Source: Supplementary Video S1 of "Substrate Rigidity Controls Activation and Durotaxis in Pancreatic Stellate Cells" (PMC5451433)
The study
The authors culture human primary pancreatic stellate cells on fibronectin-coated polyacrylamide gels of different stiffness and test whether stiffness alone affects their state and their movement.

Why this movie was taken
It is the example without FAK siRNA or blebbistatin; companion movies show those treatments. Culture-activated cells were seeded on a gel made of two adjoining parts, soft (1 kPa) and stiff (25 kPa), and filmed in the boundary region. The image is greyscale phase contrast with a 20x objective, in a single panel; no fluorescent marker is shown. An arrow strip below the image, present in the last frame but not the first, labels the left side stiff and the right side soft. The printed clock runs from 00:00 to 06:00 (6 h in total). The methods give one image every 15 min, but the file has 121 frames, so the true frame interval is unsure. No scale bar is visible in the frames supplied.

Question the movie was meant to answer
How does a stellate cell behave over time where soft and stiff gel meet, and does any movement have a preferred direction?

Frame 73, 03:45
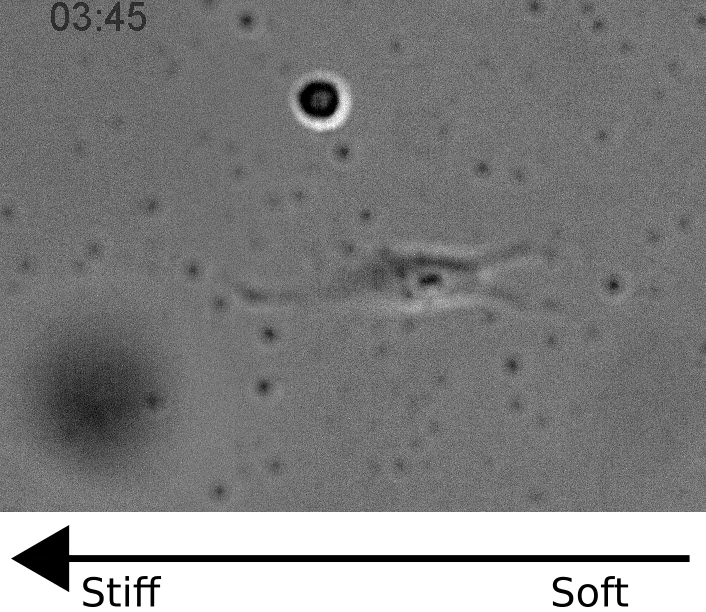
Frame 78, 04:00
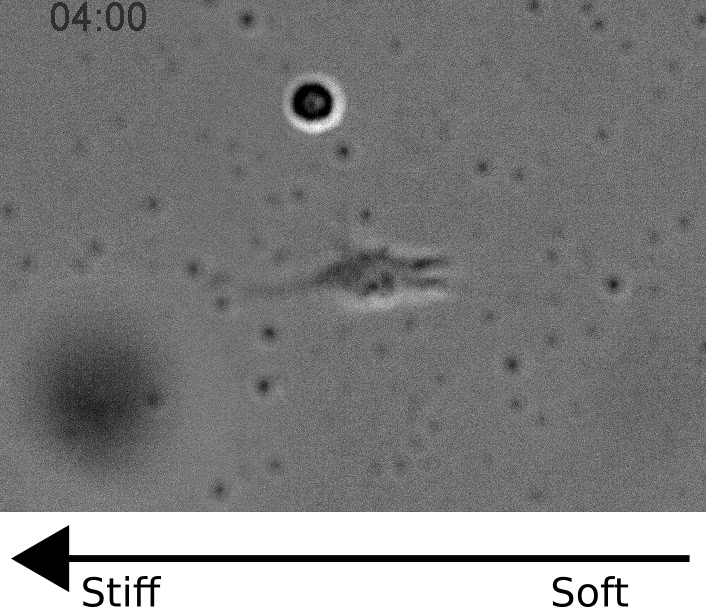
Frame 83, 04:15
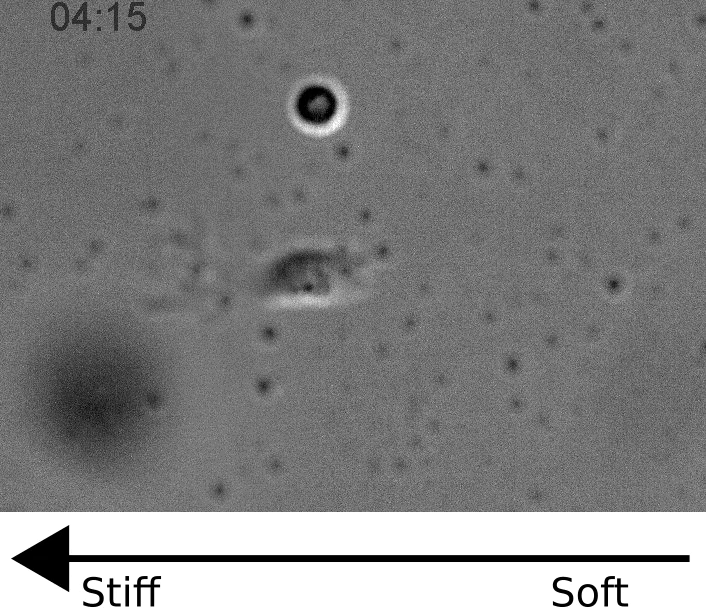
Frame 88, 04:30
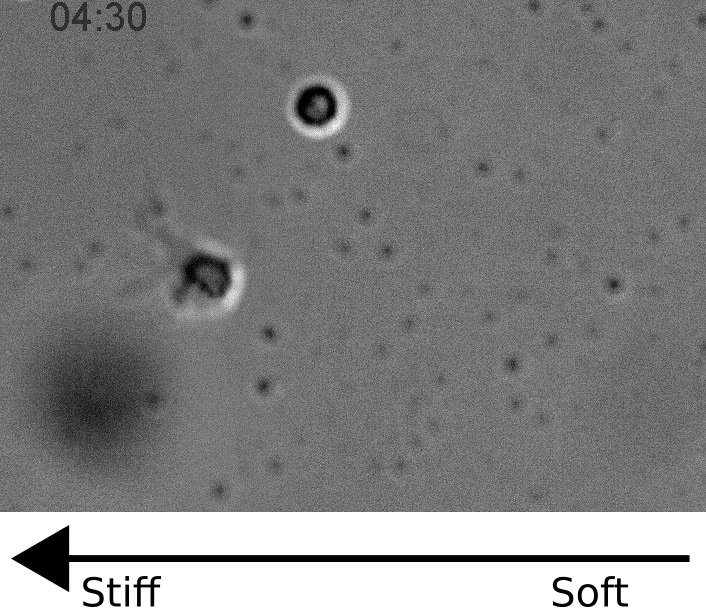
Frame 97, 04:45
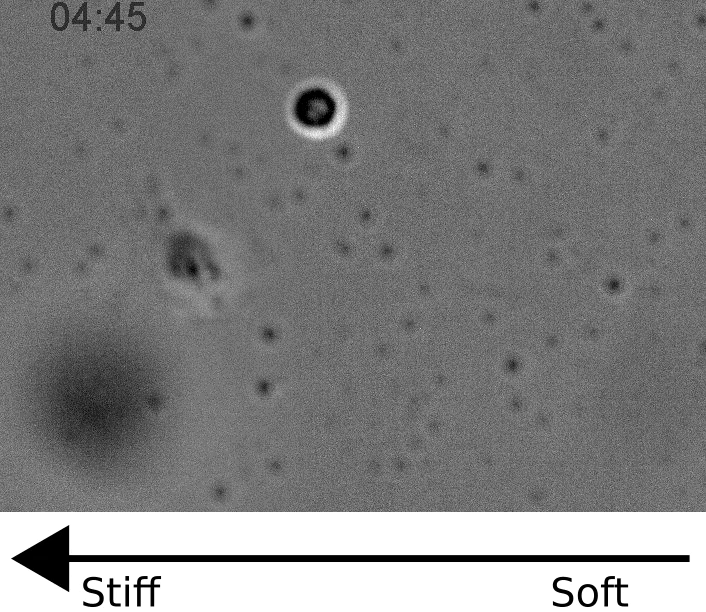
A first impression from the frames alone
A speck ahead of the front was drawn toward the cell and later returned to its place, suggesting reversible gel traction at the front. At 03:45 this speck sits where it had been since the start. It shifts very slightly toward the approaching cell at 04:00 and more clearly at 04:15, while deeper neighbours stay put. The cell covers it at 04:30. By 05:00–05:30 a faint speck is visible again at about the original place. The 04:15 note left open whether gel traction or rearward actin flow had moved it; a return to origin favours elastic gel deformation. In other mesenchymal cells, myosin II tension at front adhesions pulls substrate inward. If the traction reading is right, the gel under the front was still compliant enough to move visibly, or the pull was strong. That could help place the unseen junction. The displacement is only a few pixels, and the speck's identity after being covered is assumed.

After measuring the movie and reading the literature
Cell tugs specks; three do not fully return
One pancreatic stellate cell pulled three small specks near its front toward itself, and all three came to rest 3 to 7 pixels from where they began, although at least two of three comparable specks behind it went back close to their starting place.

A crawling stellate cell holds its gel and pulls. The authors tracked no beads in this movie, but tiny dark specks on or in the gel serve as accidental markers. What cannot be tested here comes first: there is no cell-free reference, no speck depth and no scale, so the mechanism stays open. All counts come from one cell, in 25 distinct images.

The first reader's speck was truly pulled. Against 17 distant specks that hold still to 0.3-0.4 px per axis, it is at rest until 03:45, shifts 1.6 px at 04:00 and 5.5 px toward the cell at 04:15. A neighbour 58 px away never moves more than 0.5 px. Drift and focus are excluded.

Its return is not confirmed. From 05:30 to 06:00 it rests 3.0 px from its origin, on the far side in x, with unchanged contrast and width. Two more specks at the front do the same, ending 4.8 and 7.4 px off, so 0 of 3 front specks returned. They are the three largest shifts among 93 specks compared before and after.

Behind the cell the picture is mixed. Of five specks with clear excursions, two were already displaced when filming began and cannot be judged. Of the other three, two came back to within about 0.3-0.85 px after moves of 6.5 and 4.9 px, and one stayed 1.5 px off. The method can therefore see a near-complete return, but a clean difference between soft and stiff side is not shown.

The likeliest account is traction by the cell, partly reversible, with some slipping of loosely held surface specks where the cell paused. In support, the most displaced speck moved while its faint companion, 12-14 px away, stayed; that is one pair, and the companion may lie deeper. A lasting change of gel or coat and a remaining pull are weaker rivals; the final offsets do not point at the cell. Because slip is possible, displacement cannot be read as stiffness or used to place the hidden junction.

The other movies do not settle it. Near the rounded blebbistatin-treated cell no movement above noise was found, and one dot in the FAK movie is ambiguous.

The passages and figures read report cell movement, not substrate movement. That cells displace polyacrylamide is long established; PMC4585148 and PMC7334032 measure it with beads. This is an ordinary effect in a new movie, with three unreturned specks as its only oddity.

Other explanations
1. Purely elastic strain with full return (first reader). For: D and L (2 of 3 rear). Against: A, B, C (0 of 3 front return) and E. 0.1 for the front specks.
2. Pull still present at 06:00. For: the cell is still in view and thin fibres may remain attached. Against: C is displaced right and A left and up, not toward the cell at its left and below; values stable over 3 images. 0.2.
3. Plastic or viscous gel or coat deformation. For: stable residuals; A and C point to the former cell site; E also keeps a residual. Against: PAA is described as nearly purely elastic (PMC7334032); C's companion stayed, unless it is deeper. 0.2.
4. Optical shift by lamella or halo. For: affects 05:00 and perhaps some of 04:15. Against: residuals persist after the cell leaves. 0.05.
5. Drift or focus: 17 reference specks still, directions differ. <0.02.
6. Different particle after cover: amplitude/width match for A and B; C keeps NCC of at least 0.84 throughout. A cell-borne extra spot appears at 05:30 and vanishes, showing the risk. 0.05-0.1.
7. Rearward actin flow carrying particles on the cell surface: compatible with slip; not separable at 15 min. 0.3 as contributor.

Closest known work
Nearest opened: PMC4585148 (passages), microglia traction microscopy on PAA with beads and a trypsin reference, and a model in which a pull deforms softer gel more. Same: cells visibly displace PAA. Different: cell type, embedded beads, real reference state. PMC7334032 (opened, passages): bead-displacement traction microscopy; PAA nearly purely elastic. PMC10739161 (opened, passages): fibroblasts crossing an elasticity boundary; cell shape and paxillin, no marker slip in passages read. PMC5299216 (abstract opening only): bead carried rearward on a fibroblast lamellipodium. PMC5364437 (opened) not relevant. PMC2192381 and PMC5055071 could not be opened. Left as new: only that 3 specks under one stellate cell's front did not return; mechanism unknown.

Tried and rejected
Against my reading: E did not fully return (1.49 px); O (409,323) ends 1.46 px off without a clear excursion and P (476,234) 1.52 px at low correlation. M was used as recoil evidence in my draft; withdrawn, no unloaded baseline. An automatic touched/untouched classification was run but its cell mask was leaky (area about 12,000-17,000 px, centroid near (200,290) at 06:00 when the cell is near (95,325)) and it omitted A, B, C; not used. Distance decay cannot separate gel strain from slip: it is as steep beside D, which recovered. The first S2/S3 near/far test included the cells. No traction or modulus estimate: no scale.

